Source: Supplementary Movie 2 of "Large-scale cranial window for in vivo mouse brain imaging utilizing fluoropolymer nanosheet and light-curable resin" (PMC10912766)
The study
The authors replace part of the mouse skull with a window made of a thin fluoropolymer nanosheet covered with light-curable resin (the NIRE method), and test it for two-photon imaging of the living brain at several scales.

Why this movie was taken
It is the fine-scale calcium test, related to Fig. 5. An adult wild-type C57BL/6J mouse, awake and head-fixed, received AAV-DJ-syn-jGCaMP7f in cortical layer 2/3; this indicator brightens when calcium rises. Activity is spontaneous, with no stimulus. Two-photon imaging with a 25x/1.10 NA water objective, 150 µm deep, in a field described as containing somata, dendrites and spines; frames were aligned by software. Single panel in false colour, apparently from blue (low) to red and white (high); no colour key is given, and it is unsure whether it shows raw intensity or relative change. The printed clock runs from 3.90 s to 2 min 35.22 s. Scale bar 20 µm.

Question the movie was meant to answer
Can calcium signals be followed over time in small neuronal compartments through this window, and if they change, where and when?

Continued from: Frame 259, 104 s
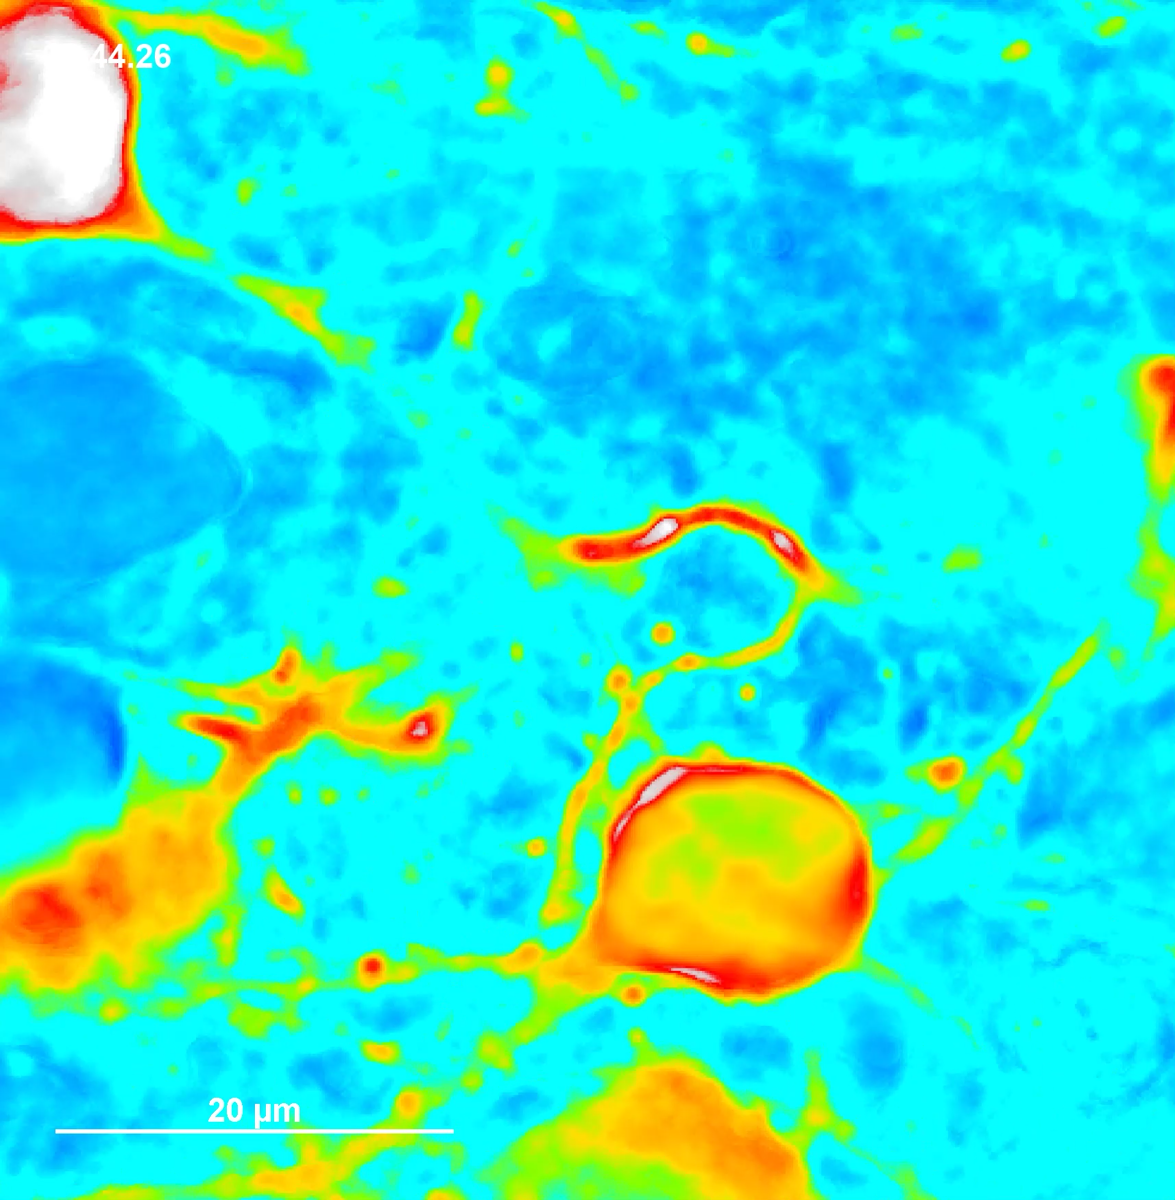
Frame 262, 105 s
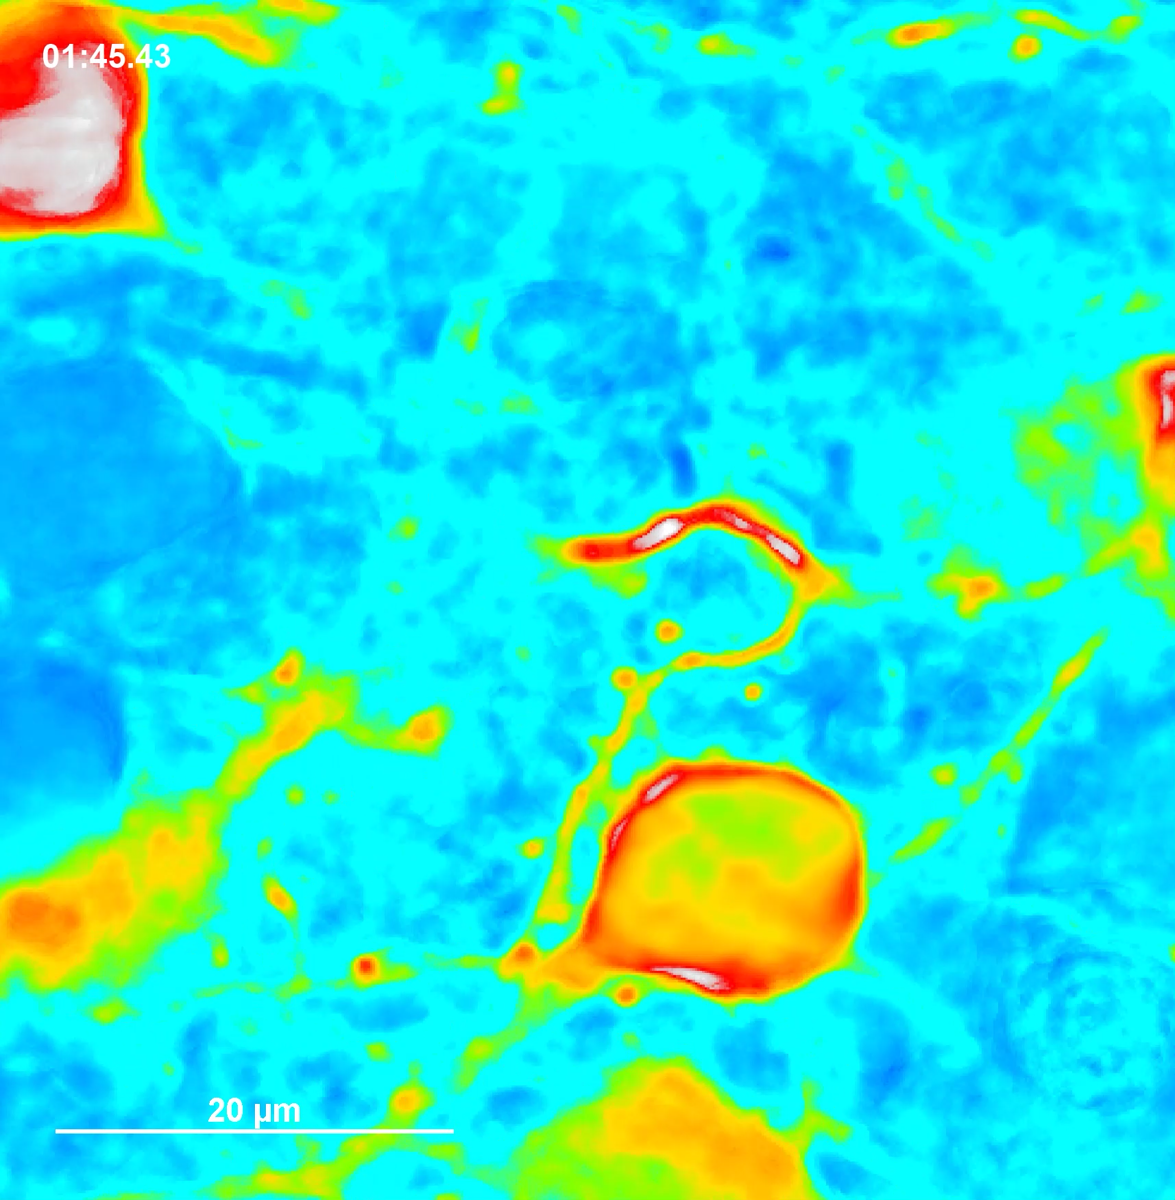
Clearance continues in the first and third cells, while activity persists in another arbor. The first neuron's dendrite dims at each step over 1.2 s until only faint fragments remain. Its soma is still largely saturated but is now receding, with the upper part falling first, as expected when a large volume empties slowly after spiking stops. The third cell fades in both soma and thick process, and the crossing spiny dendrite beside it loses its saturation too. The fourth cell's body has reached its maximum and is starting to fall.

The curved neurite resists this trend: its saturated stretches lengthen until about 105 s, then level off, suggesting continued input or spiking there. The right-edge process, which has been climbing alongside it since about 102.7 s, reaches saturation, and by 105 s a diffuse patch beside it brightens, followed by a thin branch. The curve, the process beside the second soma and the right-edge dendrite also rose together at 4 s, so they are probably one neuron's dendrites or share their drive; the patch may be an out-of-focus part of the same arbor. The second soma's interior is still at its ceiling. Both left neighbours stay dark.

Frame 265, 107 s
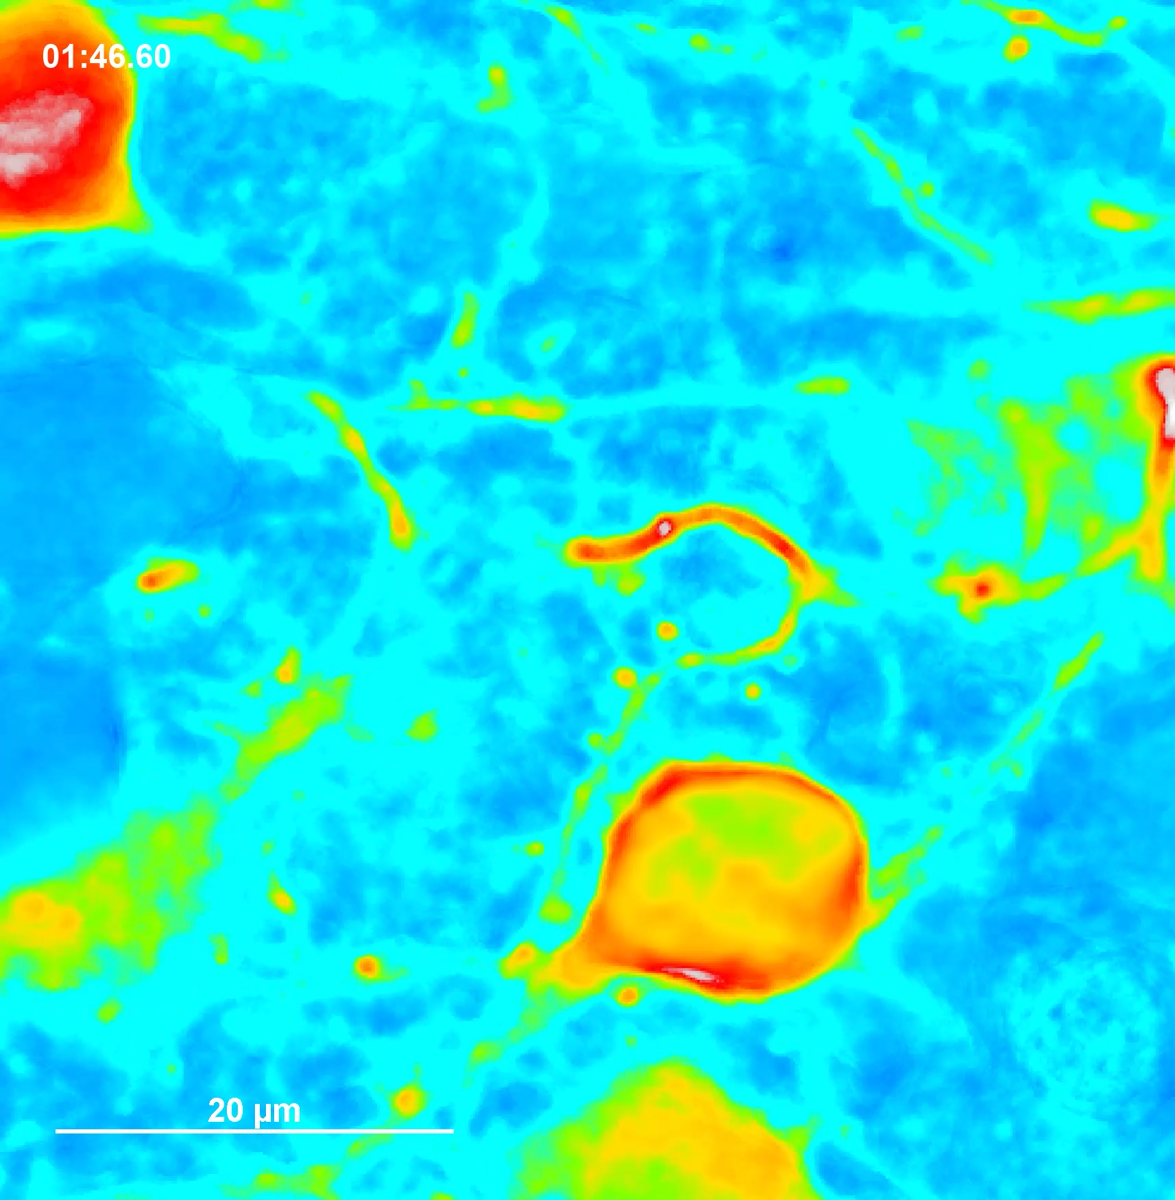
Calcium is now being cleared from the curved neurite too, so the activity that outlasted the first neuron's burst is ending. Over 1.2 s its saturated stretches shrink to one spot, and its thin continuation beside the second soma fades, fitting faster clearance in the thinner part. The first soma's saturated area keeps receding, and the third and fourth cells and neuropil dim further. The second neuron's upper rim leaves saturation; its inner soma is still clipped, so it cannot tell us how the nucleus is doing.

Against this decline, the Y-shaped neurite active at 76 s has switched on again. Its two limbs, a beaded stretch about 9 µm long and a straight process, follow the same paths as then and brighten together from about 106 s. That shared course points to one process with renewed input or spiking. A 3 µm segment between the left neighbours also brightens, perhaps a local event or a crossing axon. At the right edge, the dendrite stays high and the diffuse patch spreads away from it, perhaps through continued activity there. Both left neighbours stay dark.

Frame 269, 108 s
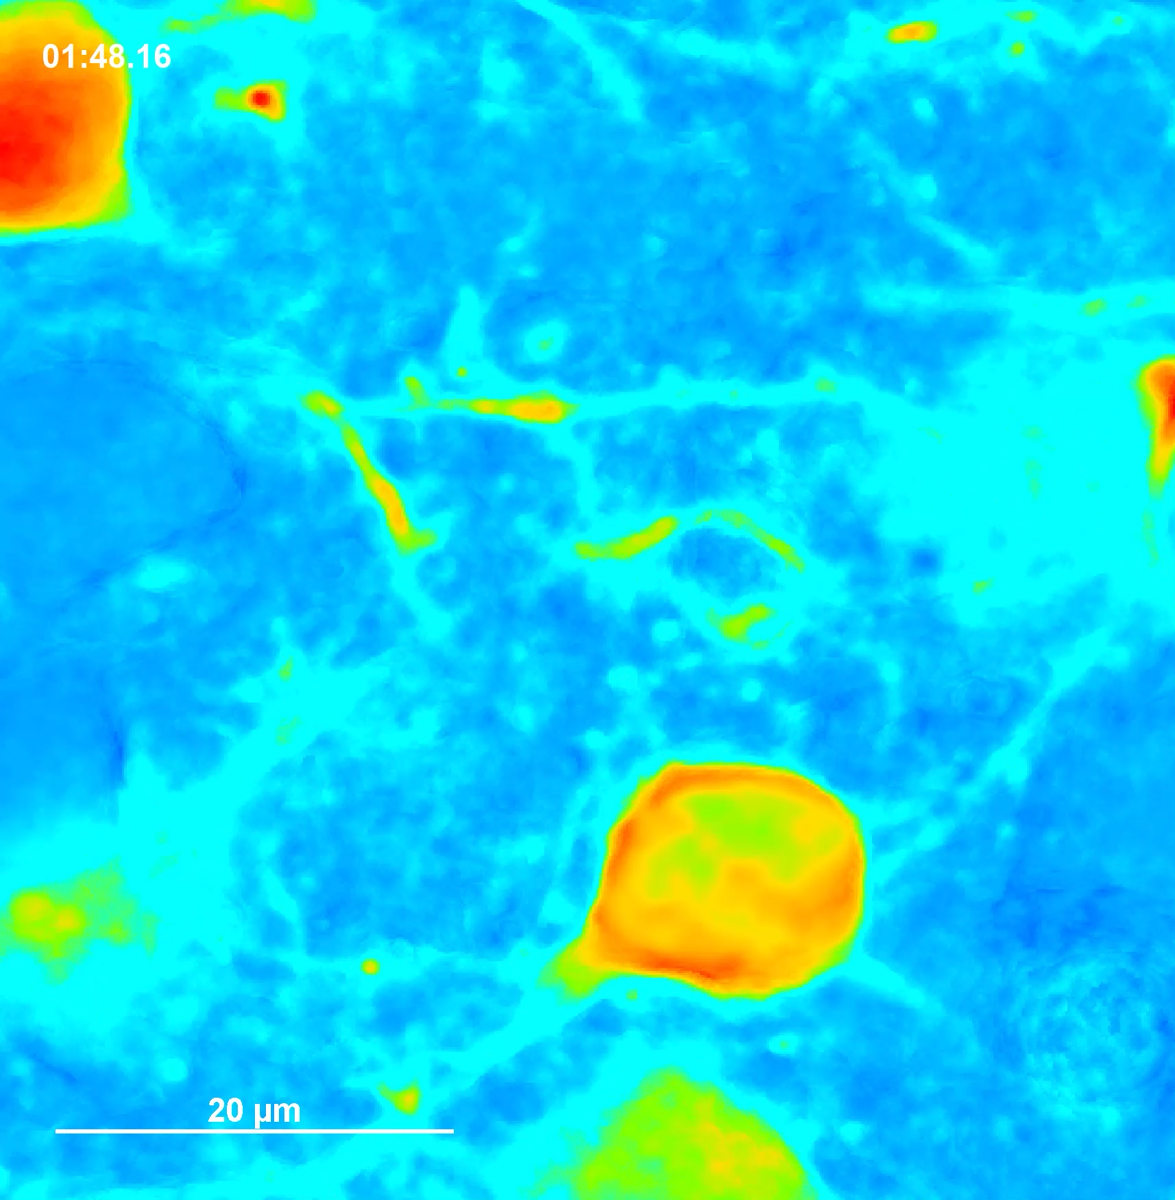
The burst is now winding down across most of the field. Over about 1.6 s the first soma drops out of saturation and keeps falling. The curved neurite dims at each step and its thin loop breaks up, while the third and fourth cells and neuropil also recover. The right-edge dendrite joins the decline, losing saturation as its diffuse patch sinks toward background, so the activity there has probably ended together with the curve's. The second neuron's rim falls, but its inner soma is still at the measurement ceiling, so rim and nucleus cannot be compared yet.

The Y-shaped neurite beside the left neighbour keeps both its limbs bright, which shows that the plane is steady and supports real clearance elsewhere. The 3 µm segment between the left neighbours fades smoothly, so a brief event there is plausible.

Near the first soma, a spot about 1–2 µm across appears at 107.0 s, fades, then jumps brighter within 0.4 s at 108.2 s. A bouton or spine activated twice is possible, but so is slight movement of a crossing process. Both left neighbours stay dark.

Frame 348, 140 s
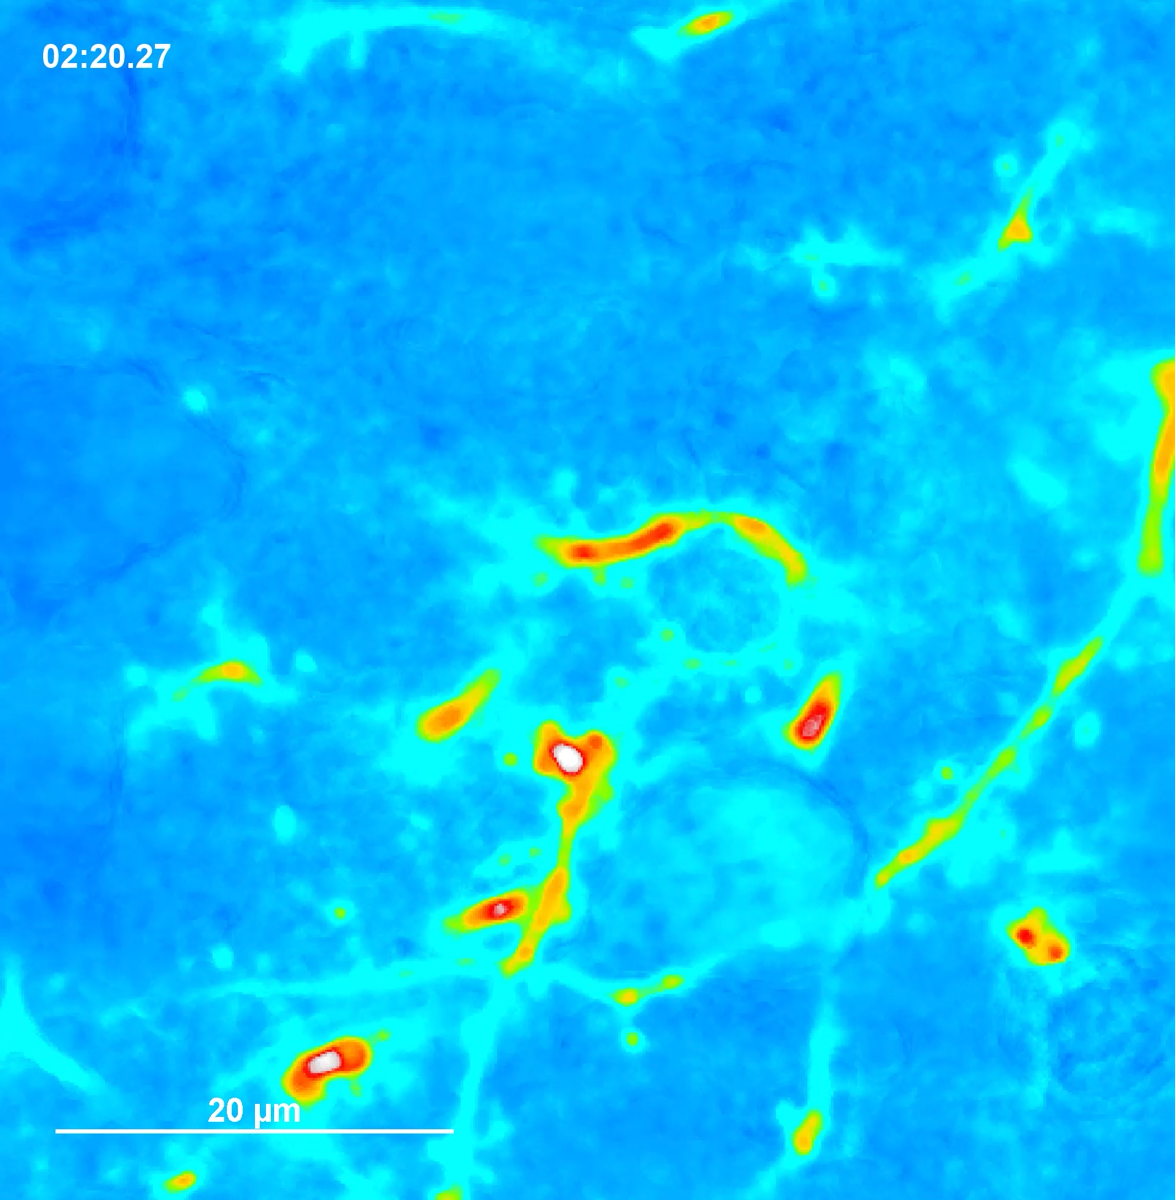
The neurons that carried the burst have returned to rest, while calcium is now high mainly in scattered neurites. The first soma's cytoplasm cleared by about 114 s and the second's by about 118 s; in both, the nuclear region stayed bright a few seconds longer, as expected if the nucleus loads during sustained firing and empties after the cytoplasm. The third and fourth cells also sank into background. None of the first, third or fourth cells fired again in this interval. The second did so weakly at 132 s, when its soma and dendrites rose together to a low level; the faint outline at 140 s is the tail of that event.

The curved neurite, silent since about 110 s, has lit again within the last second, together with the process along the second soma's side and the right-edge dendrite, now a beaded process about 30 µm long. The same set rose together at 4, 51 and 103 s. Because the second soma is nearly quiet, these are probably dendrites of another neuron.

Several short segments, 2–3 µm long, had saturated about 3 s earlier, before the arbor rose. They could be local events or axons crossing the plane.

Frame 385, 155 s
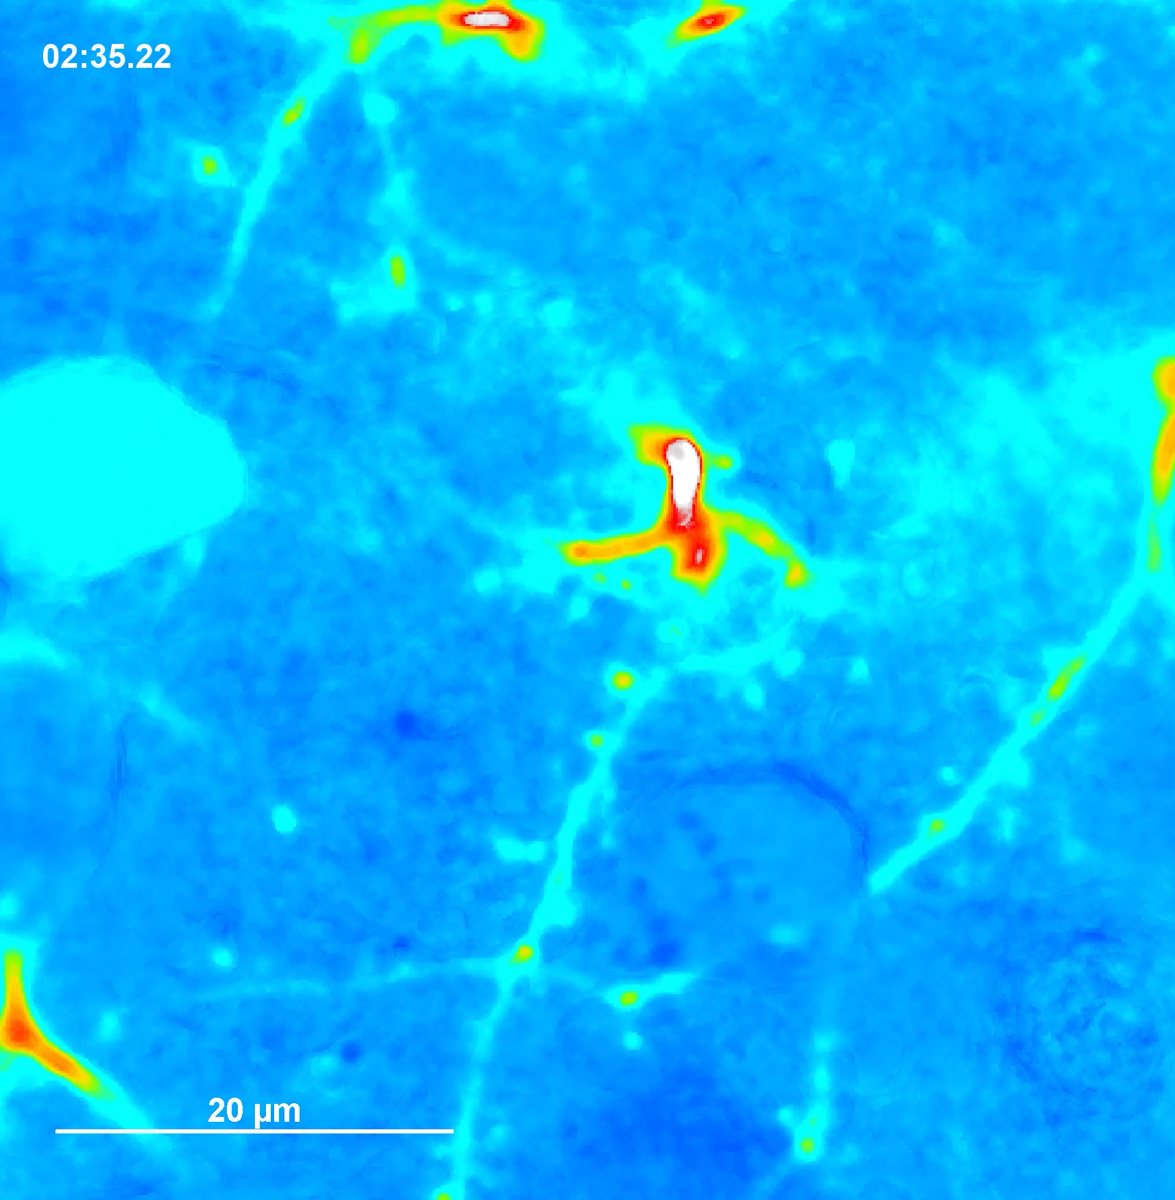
The upper left neighbour, dark until now, has fired and is already recovering. At about 143 s its cytoplasmic rim rose first, its nuclear region followed within about a second, and at least two spiny dendrites and an upward branch lit up with it, as expected for spikes back-propagating into an arbor. The dendrites cleared within a few seconds and the soma declined over about 10 s, so the even, low signal at 155 s is the tail of that burst. Its earlier darkness therefore meant inactivity, not an inability to respond. The other neighbour stays dark.

The curved neurite and right-edge dendrite did not simply stay bright: both fell to background by about 148 s and rose again together in the last 1.5 s, along with the process beside the second soma, now a thin shaft with brighter, probably spine-like, heads. Another coordinated event in one arbor, or shared input, fits this. A thicker segment about 7 µm long that crosses or joins the curve went from background to saturation within about 0.8 s, so it is active rather than newly in focus, though its owner is unclear.

Branched dendrites at the upper and lower-left edges also brighten, probably through back-propagation or local spikes in neurons whose somata are not visible. Activity has again moved to different cells and branches.

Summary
JGCaMP7f reports calcium that most likely enters layer 2/3 neurons through voltage-gated channels during spikes, or through NMDA receptors at active synapses. Pumps and exchangers then remove it. At 4 and 33 s only neurites were strongly active. A first neuron fired at about 37 and 41 s, again at 70 and 73 s, and then at 80, 89, 94 and 102 s, its soma and dendrite rising together each time. A second neuron fired at 74 s, its rim brightening within about 0.4 s, then at 79 s and from 98–99 s, and weakly at 132 s. Around 100–104 s neuropil was raised, a third cell peaked near 102 s, and a fourth cell body at the lower edge peaked near 104 s. A curved neurite outlasted the first neuron's burst, and activity wound down by 108 s. The upper left neighbour, silent until then, fired at 143 s and had almost recovered by 155 s. Dendrites cleared before somata. Cells were thus recruited in overlapping but staggered episodes, probably under loosely shared drive.

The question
The movie answers the question largely for somata and dendritic branches and only partly for spines. Onsets within one or two frames, clearance over seconds, and opposite changes in neighbouring cells are all visible: the second neuron's onset at 74 s, the first neuron's dendritic clearance at 74–76 s and its burst at 102–108 s. The same neurites reappear in the same places in separate episodes, so most appearances of thin processes reflect activity; focus shifts are a minor factor, with a slight displacement near 102 s. In mouse motor cortex, too, most dendritic calcium transients coincide with global events (PMC6821494). For spines, heads brightened with their shafts at 74 and 80 s, and one exceeded its shaft at 79 s. The best candidate for a spine-only event is a 2 µm spot beside the 33 s dendrite. It lit over a second before that dendrite and again, with the dendrite dark, near 46, 54 and 63 s; it could still be a bouton or another neurite. Limits are display saturation and a second ceiling: the second soma's interior froze in one fixed pattern during its strong episodes, as a clipped signal divided by resting brightness would, so its plateaus do not show steady calcium. Soma and dendrite rose too closely together to show where signals began.

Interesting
First, the curved neurite, its loop, the process beside the second soma and the right-edge dendrite rise together in every major episode, near 4, 51, 103, 140 and 155 s (correlation of curve and right edge 0.84). They probably belong to one neuron whose soma is out of view, or share strong input. Confidence is moderate to high that they are co-active, moderate that they are one cell. Volumetric imaging or sparse labelling would test this.

Second, the nuclear region lags the cytoplasm. In the second neuron the rim led at 74 s, but during recovery at 92–97 s and 114–121 s the cytoplasm had cleared while the nucleus stayed brighter; the first neuron did the same after 110 s. After the brief 74 s burst the nucleus did not outlast the rim, so loading may need sustained firing. Since calcium crosses the nuclear envelope without a detectable barrier in hippocampal neurons (PMC1950097), diffusion, buffering and the nucleus's distance from membrane pumps may matter more than the envelope. This could help integrate spiking for gene regulation. Confidence is moderate, because out-of-plane cytoplasm contributes. Separate nuclear and cytosolic indicators would decide.

Third, the upper left neighbour stayed dark through the network burst, then fired at 143 s. It may be a different cell type or receive different input. Its selectivity is clear, its cause unknown. Longer recordings, cell-type labelling and targeted patch recording would help.

